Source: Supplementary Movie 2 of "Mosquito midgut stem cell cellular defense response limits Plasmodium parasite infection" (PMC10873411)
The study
The authors use Anopheles stephensi mosquitoes infected with the rodent malaria parasite Plasmodium berghei to study midgut progenitors (stem cells and enteroblasts) during infection. Oocysts are the parasite stage that grows under the basal lamina of the midgut epithelium.

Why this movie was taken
To watch progenitors and oocysts in the same live tissue, about 10 days after infection. Females of the HP10 line (GAL4 enhancer trap driving UAS-tdTomato) had a second blood meal to distend the midgut; heads and legs were removed, and the midgut was imaged by confocal microscopy through the cuticle. Red: tdTomato, in midgut progenitors (the line also labels hemocytes). Green: GFP made by the parasites, marking oocysts. Single panel, side view of a z-stack (1 µm steps); lumen and basal sides are not labelled. The printed clock runs from 0 to about 9 h 30 min over 115 frames, or about 5 min per frame, although the methods say one stack every 10 min. Scale bar 30 µm.

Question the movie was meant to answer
How do the position, shape and fluorescence of progenitors and oocysts behave relative to each other over several hours?

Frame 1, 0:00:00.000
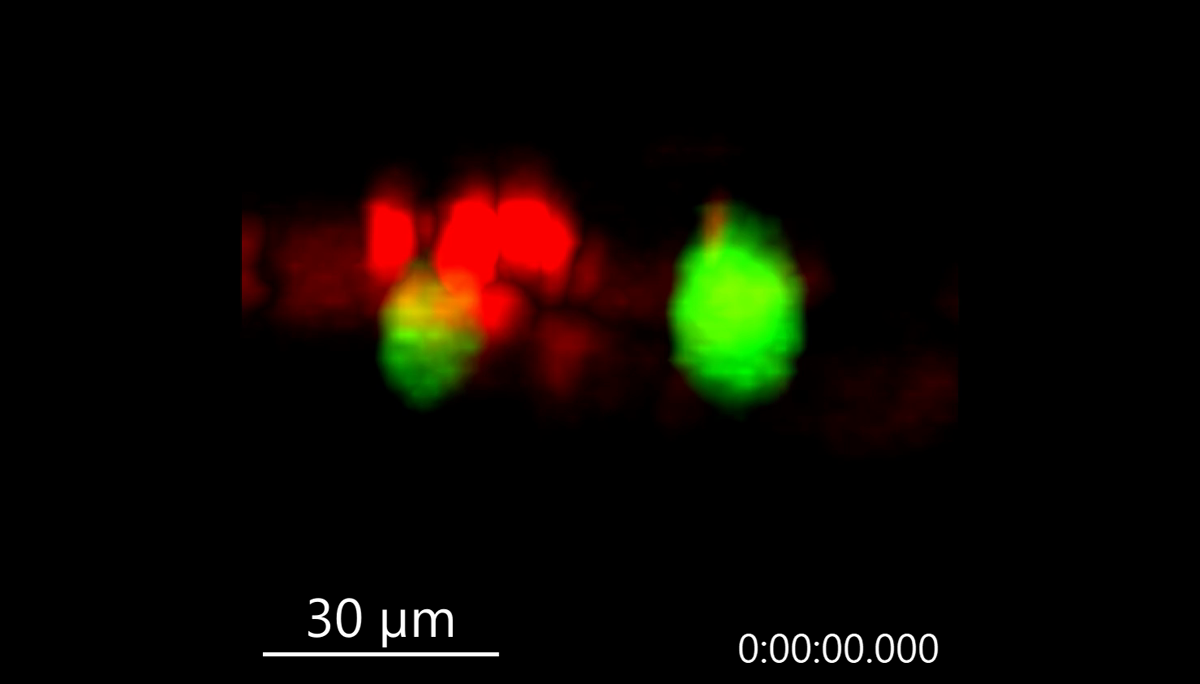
The mosquito midgut is a single layer of mostly absorptive enterocytes resting on a basal lamina. Stem cells and their enteroblast daughters lie near its base and are thought to replace lost enterocytes; in other work, midgut mitoses in *An. stephensi* rose with the intensity of *Plasmodium* infection [PMC8027260]. Ookinetes that cross settle under the lamina as oocysts, which grow for days while making sporozoites. Both populations therefore occupy the same basal niche, and the movie asks whether they stay neighbours, move or exchange material.

At the start, two GFP-expressing oocysts are in different surroundings. The smaller, about 13 µm wide, appears to sit against three or four strongly tdTomato-positive cells, probably progenitors, although a hemocyte can't be excluded by label alone. This side view superimposes cells at different distances: in the companion top view, which shares the clock and this oocyst, only one small cell overlaps the oocyst's rim, and the rest begin about 3 µm beyond it. The GFP–tdTomato overlap is therefore at least partly superposition, with one genuine close neighbour.

The larger oocyst, about 16 µm wide, is brighter and has no such cluster, only a thin tdTomato-positive streak at one end, perhaps a cell process. Axial blur probably exaggerates both oocysts' height. The faint band between them is probably surrounding epithelium. One frame can't show whether these contacts are stable.

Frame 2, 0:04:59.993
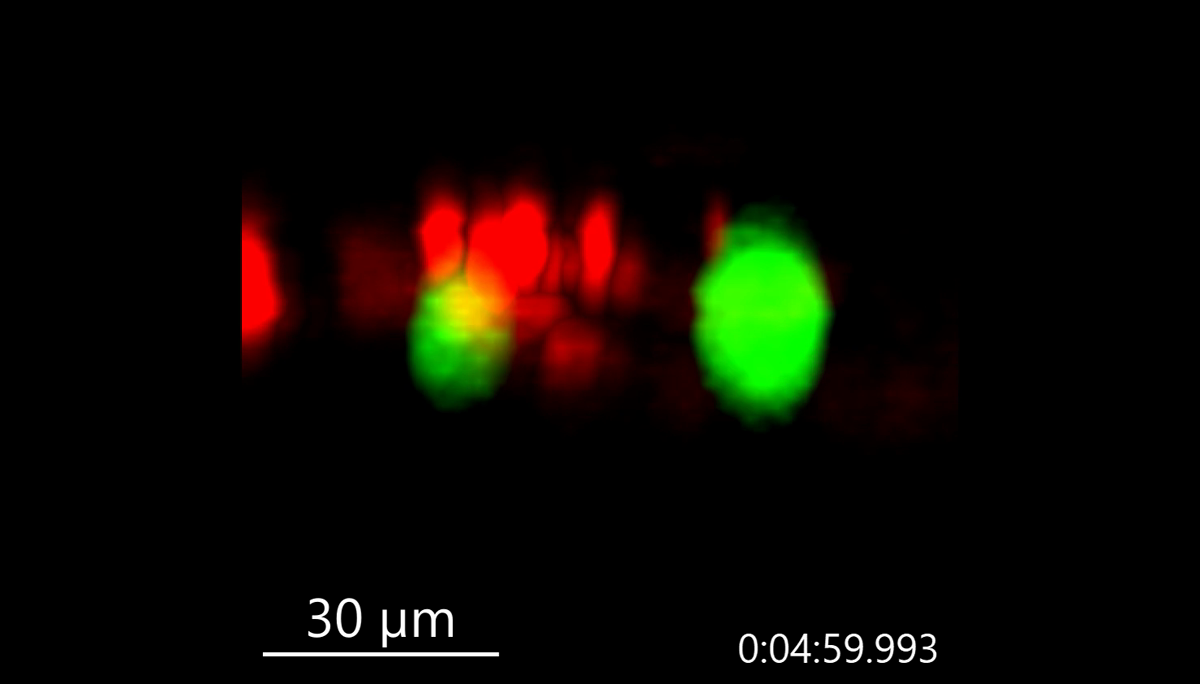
The gut wall probably shifted and deformed as a sheet, carrying oocysts and host cells with it. Both oocysts moved 3–4 µm in the same direction while keeping their size and nearly their spacing, and another strongly tdTomato-positive cell entered the field behind them. The companion top view shows that the smaller oocyst slid still farther, nearly 7 µm, along the line of sight, so the wall moved about 8 µm in five minutes. Gut muscle contraction or settling of the specimen explains such shared motion better than oocysts moving themselves, since oocysts are not motile.

The cells beside the smaller oocyst also seem rearranged: one appears closer over it, and a narrow bright cell stands apart on the far side of the cluster. Most of this can come from sliding along the line of sight, which changes which cells line up; from above, the one cell at the oocyst's rim kept nearly the same place and contact. The GFP–tdTomato overlap persists but is redistributed, so superimposition remains plausible and uptake is unproven. The streak at the larger oocyst shifted little as the oocyst moved, and now lies at its edge, which weakens the idea of firm attachment.

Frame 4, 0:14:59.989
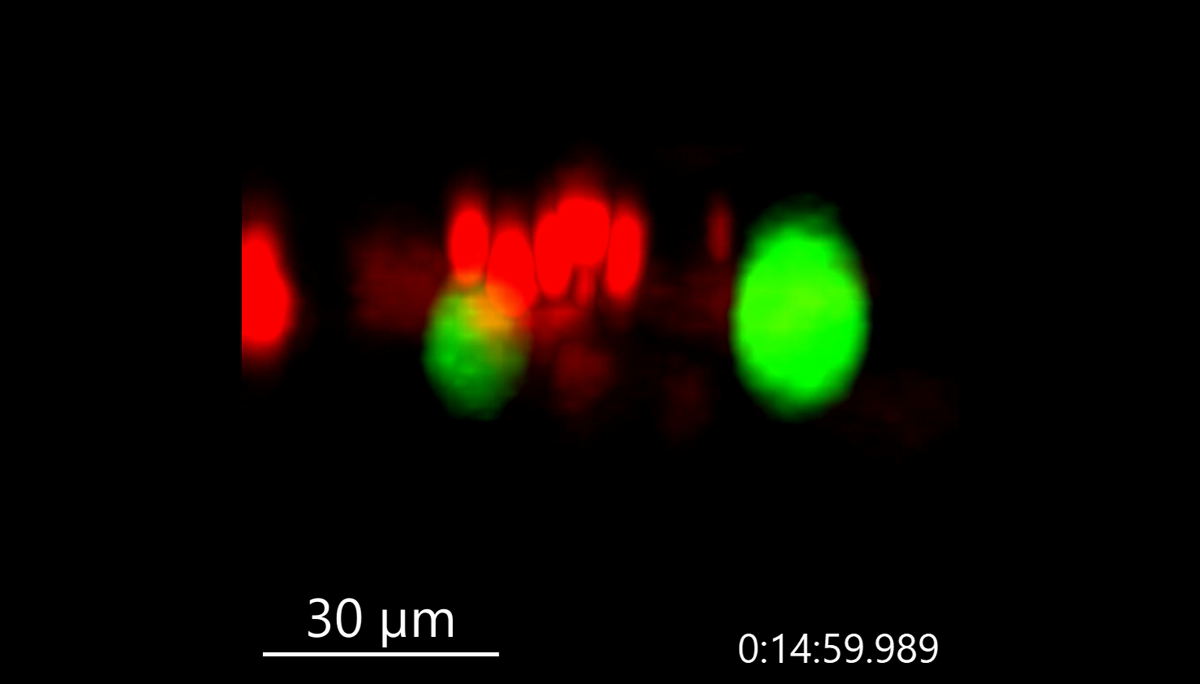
The gut wall probably keeps shifting, but now unevenly, so that neighbouring tissue stretches or shears. The larger oocyst moved nearly 5 µm, mostly in the second half of the interval, and the smaller only about 2 µm in the same direction, widening their spacing by almost 3 µm while both kept their width. Growth or oocyst motility would not readily explain that; regional muscle contraction or relaxation could.

The bright cells moved together by about 3 µm, slipping slightly past the smaller oocyst. A strongly tdTomato-positive cell also filled the gap before the formerly separate narrow cell, more likely entering the viewed section than switching on the reporter within five minutes. As the cells shifted, the GFP–tdTomato overlap shrank toward the cell nearest the oocyst, favouring superimposition or a covering cell over host protein filling the parasite.

The thin tdTomato-positive streak stayed almost still as the larger oocyst moved away, leaving a gap, so it was probably a separate cell or process, not attached.

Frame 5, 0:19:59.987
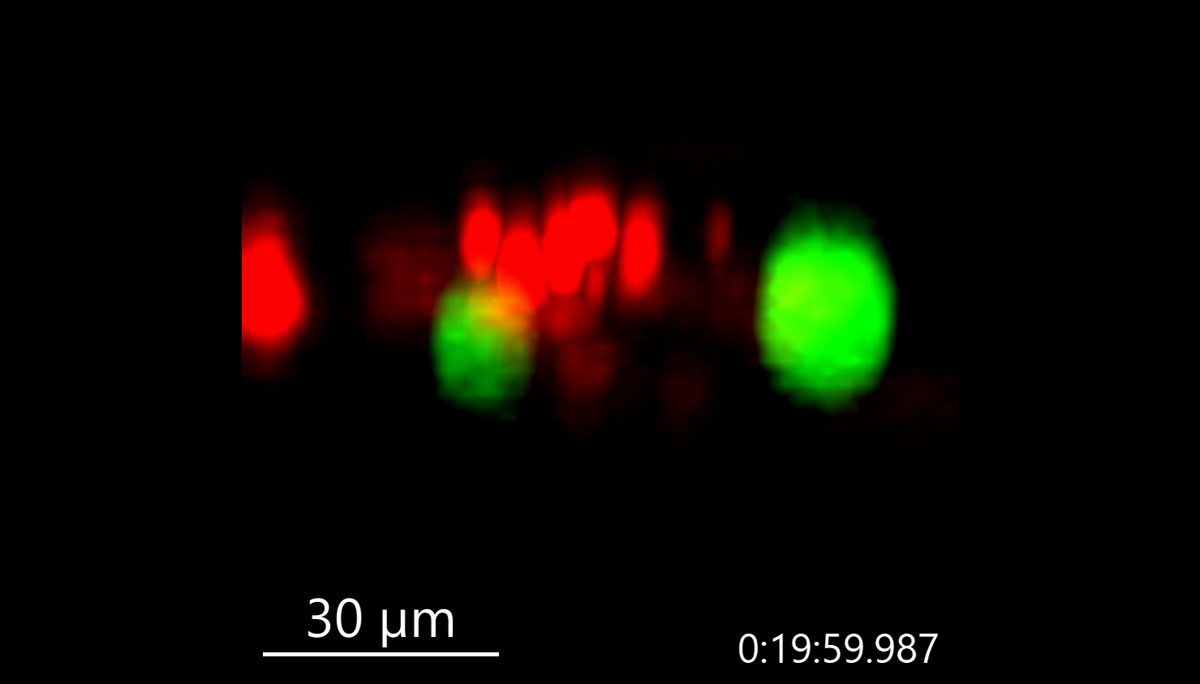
The uneven stretch of the gut wall continues, carrying the larger oocyst away from the progenitor cluster while the smaller one stays beside it. The larger oocyst moved another 3–4 µm, whereas the smaller oocyst and most strongly tdTomato-positive cells moved only 1–2 µm the same way. Regional muscle tension or slow relaxation of the distended gut fits this better than migration. Both oocysts kept their width; their more ragged outlines could come from movement during the stack.

The narrow cell at the far end of the cluster parted slightly from its neighbours. Only one tdTomato-positive cell actually meets the smaller oocyst in the companion top view, and it kept that contact. The streak stayed put as its gap from the larger oocyst widened, further supporting separate attachment.

The larger oocyst now shows a weak tdTomato-channel patch toward its cluster-facing side. The patch moved less than the oocyst, so it is probably overlapping tissue, though bleed-through or host protein inside the parasite remains possible.

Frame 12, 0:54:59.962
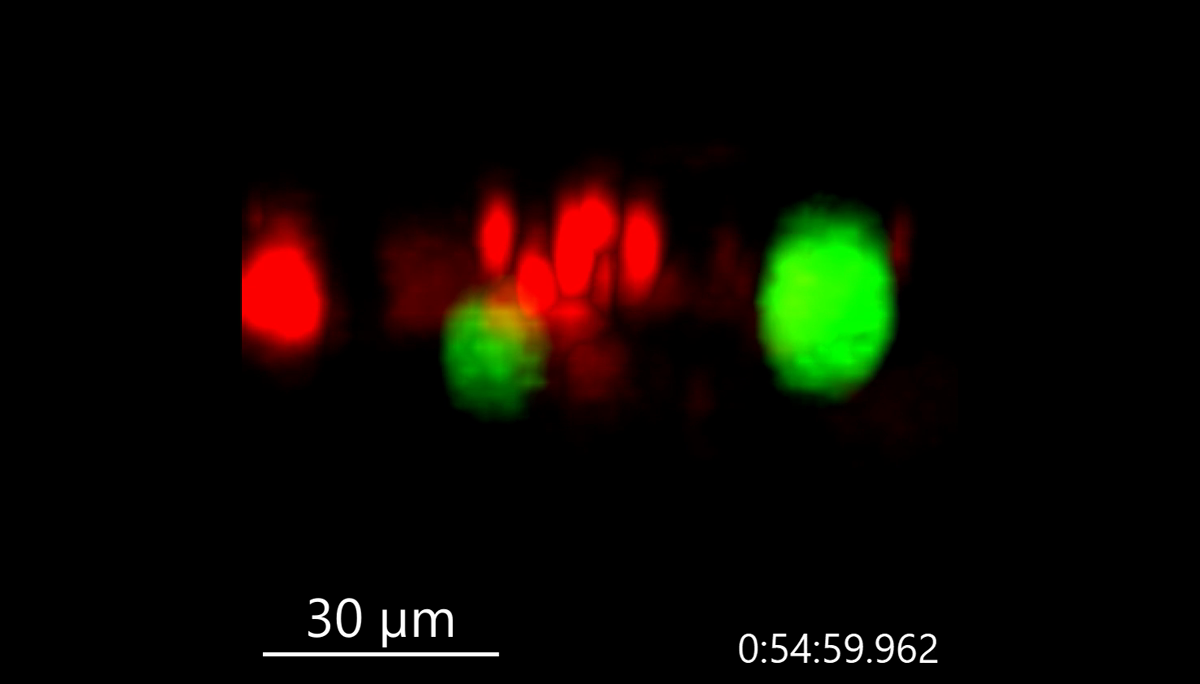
A single tdTomato-positive cell, probably a progenitor, is sliding around the rim of the smaller oocyst while the gut wall settles. From above, its contact moved about 20° around the oocyst, roughly 2.5 µm along the rim, and stayed small, about 5 µm long. In this side view that makes the cell look narrower and more clearly separated from the others. Active crawling is plausible, although rotation of the oocyst or local shear could also carry the contact round. Nothing shows division, and overlap stays on the contact side, without proving uptake.

The wall's stretch has eased. The smaller oocyst and its neighbour moved about 1.5–2 µm toward the nearly stationary larger oocyst, while the far end of the cluster barely moved, reversing part of the earlier separation. Regional relaxation or muscle tone fits this better than oocyst motility. The smaller oocyst kept its width but its GFP dropped by about one seventh as it sank more than 1 µm along the imaging axis, so attenuation with depth may contribute.

The long-stationary streak faded between about 45 and 50 minutes, just as a similar one appeared across the larger oocyst. A mobile hemocyte could have crossed about 22 µm, but two different cells entering and leaving the imaged region are equally possible.

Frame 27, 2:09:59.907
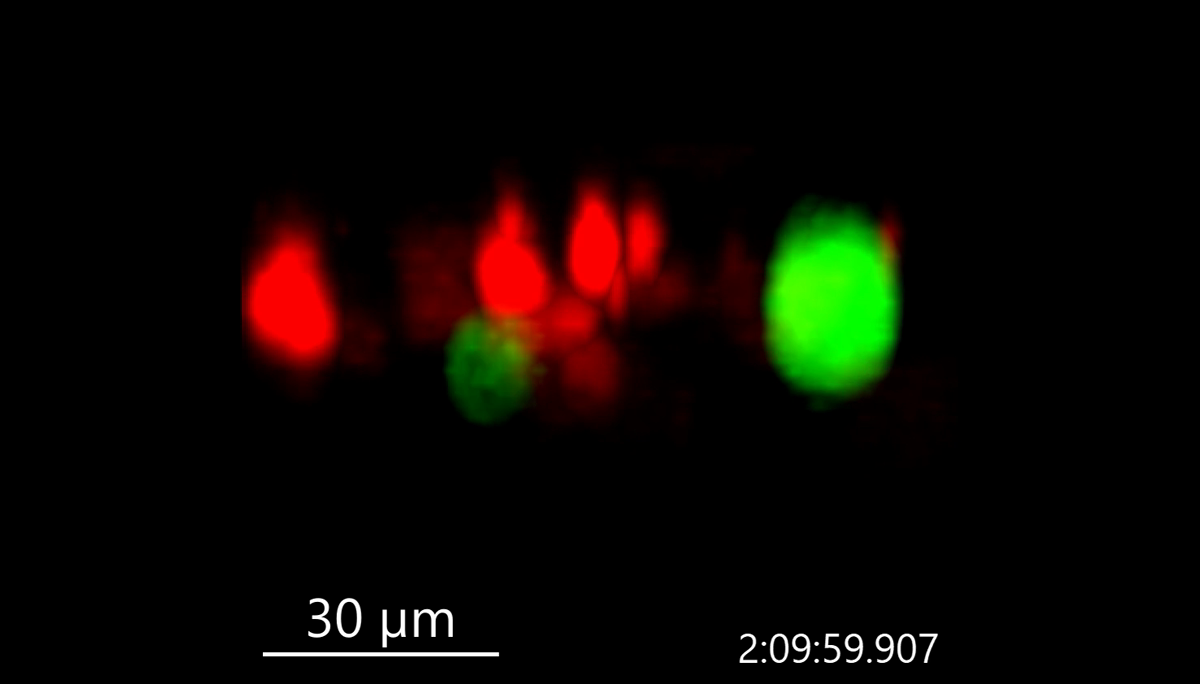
The progenitor-like cell at the smaller oocyst's rim is flattening against it and taking up more of its contact side, while the oocyst's GFP falls. In the side view the cell broadened from about 5 to 8–9 µm, mostly in the first 25 minutes. From above, it became elongated along the rim by about 1:20, and its contact lengthened from nearly 5 to more than 7 µm and swung back by about 45°. The larger oocyst and their spacing barely changed, so sheet-like gut movement no longer explains everything. Active spreading and crawling are plausible; rotation of the pair could add to the shift.

The smaller oocyst's GFP fell by about half, including away from the contact, and its visible profile narrowed from about 13 to 11 µm. The companion top view shows the same oocyst dimming in place while keeping a nearly 13 µm wide outline, so it neither left the viewed region nor clearly shrank. Parasite damage with GFP leakage could do this. It also sank about 1.5 µm along the imaging axis, so stronger attenuation by overlying tissue is possible; bleaching alone fits less well, although saturation may hide it in the larger oocyst. Overlap remains confined to the contact side, so uptake is still unproven.

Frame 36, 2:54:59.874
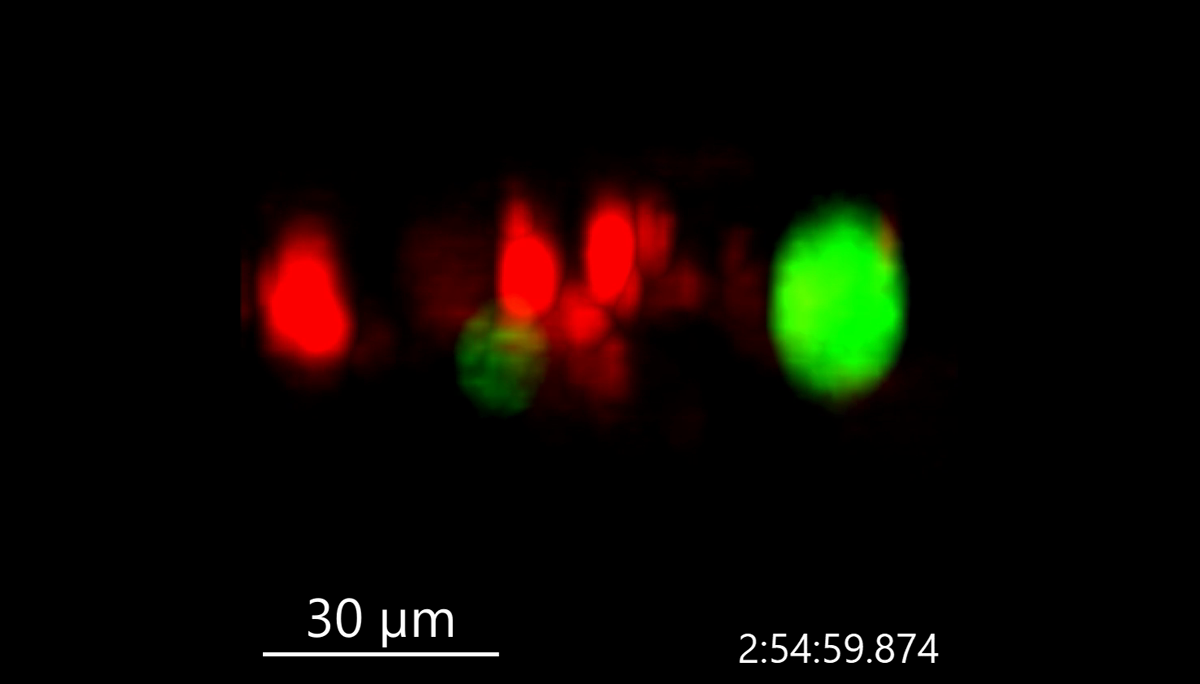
The smaller oocyst has stopped fading: its GFP fell by another sixth until about 2:30 and then held, in this view and from above. Its profile stays about 11 µm wide, grainy but with a clear boundary, and its position along the imaging axis also hardly changed, so either a leak has slowed or the attenuation by overlying tissue has become steady. The larger oocyst remains bright.

The tdTomato-positive cell against it did not go on spreading. It narrowed from nearly 9 to about 7 µm, mainly between 2:25 and 2:30, and stayed near that width. From above, its contact shortened from more than 7 to about 6 µm and moved back partway around the rim, so the retreat is real in both views and not an effect of viewing angle. This weakens the idea of progressive spreading and suggests that the cell shifts or pulses at the rim. The contact persists: their signals still overlap only on that side, so uptake remains unproven.

The host cells and smaller oocyst also moved 1–2 µm toward the larger oocyst, which moved about 1 µm the same way, suggesting mild uneven gut-wall movement has resumed. The narrow cell at the cluster's far end dimmed, perhaps leaving the imaged region.

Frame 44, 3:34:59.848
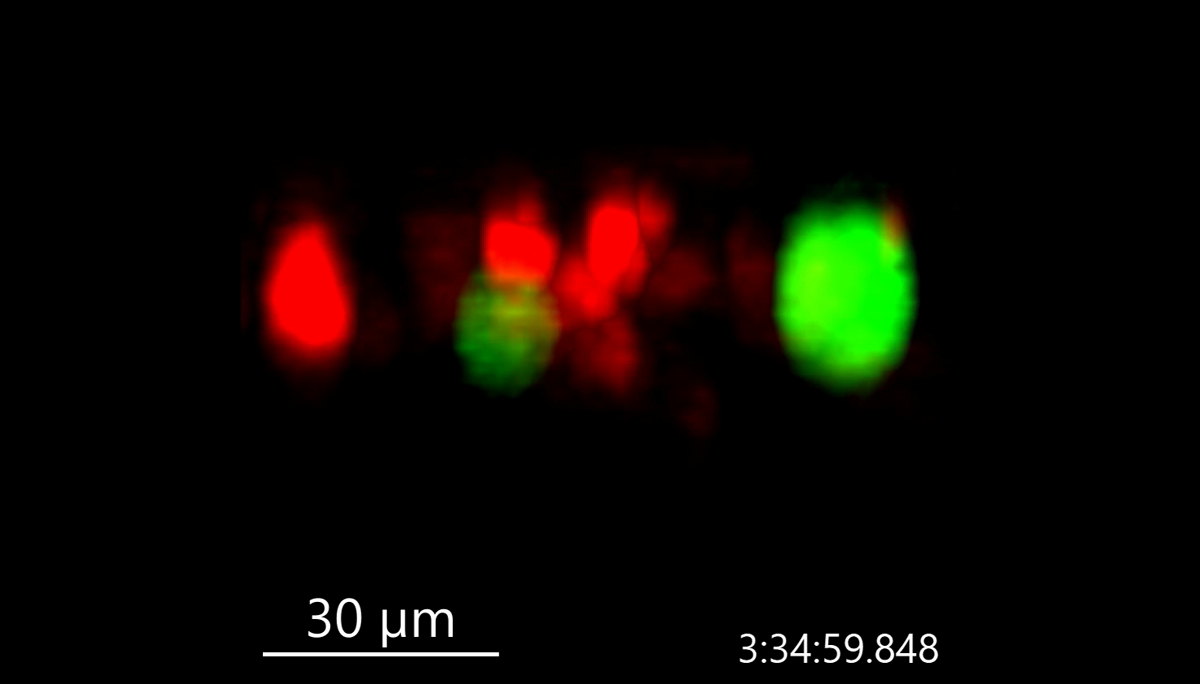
The smaller oocyst is probably not losing its contents. Its GFP nearly doubled, mostly by 3:15, and its visible profile recovered from about 11 to 13 µm. Lost GFP would not simply return, and regrowth this fast is unlikely. The companion top view brightens in step without the oocyst leaving its place, so drift out of the viewed region does not explain it either. The oocyst did rise nearly 4 µm along the imaging axis, after sinking while it dimmed. Less attenuation by overlying tissue is therefore the simplest explanation, although a reversible change in GFP fluorescence is possible. The larger oocyst kept its size and brightness.

That movement pressed the oocyst toward the tdTomato-positive cell, while its neighbours moved only about 1 µm the same way. Meanwhile the cell gradually flattened: it widened from about 7.5 to 9 µm as its oocyst-facing edge drew back roughly 4 µm, and its contact, seen from above, lengthened from about 6 to 8 µm. The oocyst may be pressing into a compliant cell, or the cell may be reshaping into a cap.

Weak tdTomato-channel signal now crosses the middle of the oocyst's profile. From above, the oocyst away from the contact contains almost none, so this is tissue in line with it, not host protein filling it.

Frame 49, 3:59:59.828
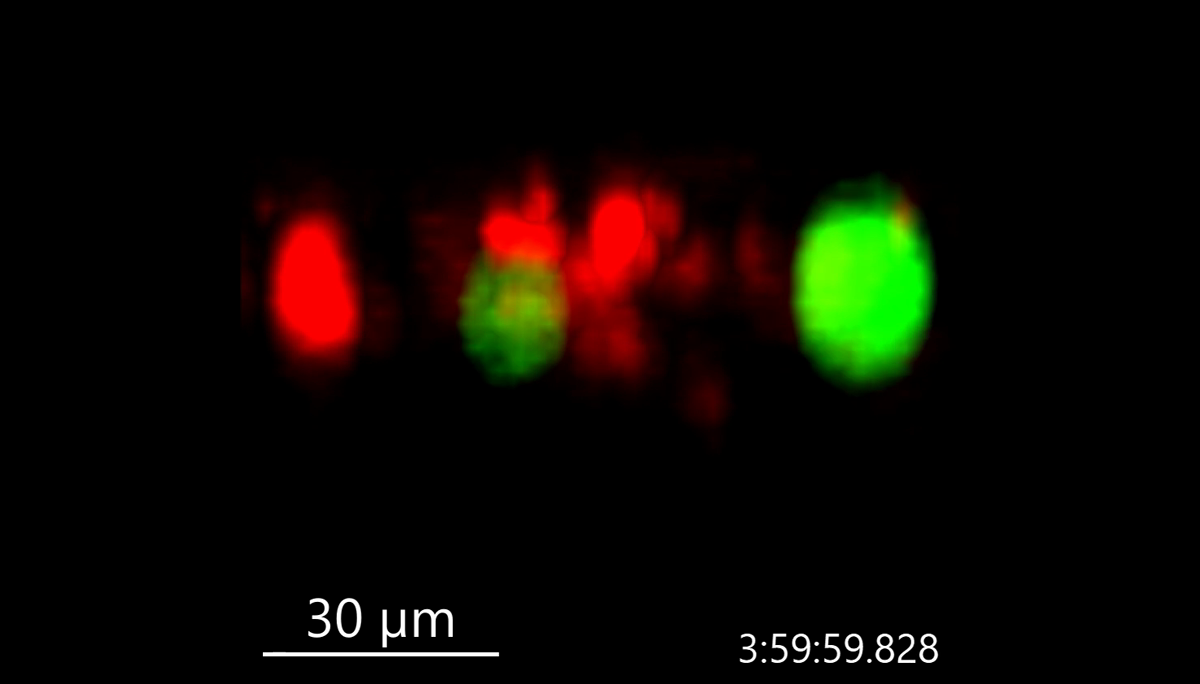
The smaller oocyst and the tdTomato-positive cell capping it continue to fit closely together, with the cell flattening further as the oocyst shifts about 2 µm toward it. The cell's oocyst-facing edge drew back by nearly 3 µm, its bright body thinned and it widened to about 10 µm. Seen from above, the contact lengthened from about 8 to 9 µm, so the cell is moulding itself around more of the rim. The smaller knob on its far side now looks more distinct, either a second cell or a lobe of the same one. The oocyst's GFP rose further at a stable width of about 13 µm, again without a sign of lysis.

A weak tdTomato-channel patch still crosses the middle of the oocyst in side view, but from above the oocyst beyond the contact edge has almost no tdTomato. The patch therefore belongs to tissue in line with the oocyst, and there is no evidence of host material inside it.

The larger oocyst drifted steadily by about 2 µm away from the cluster, whose cells moved 1 µm or less in that direction, so mild uneven gut-wall stretch has resumed.

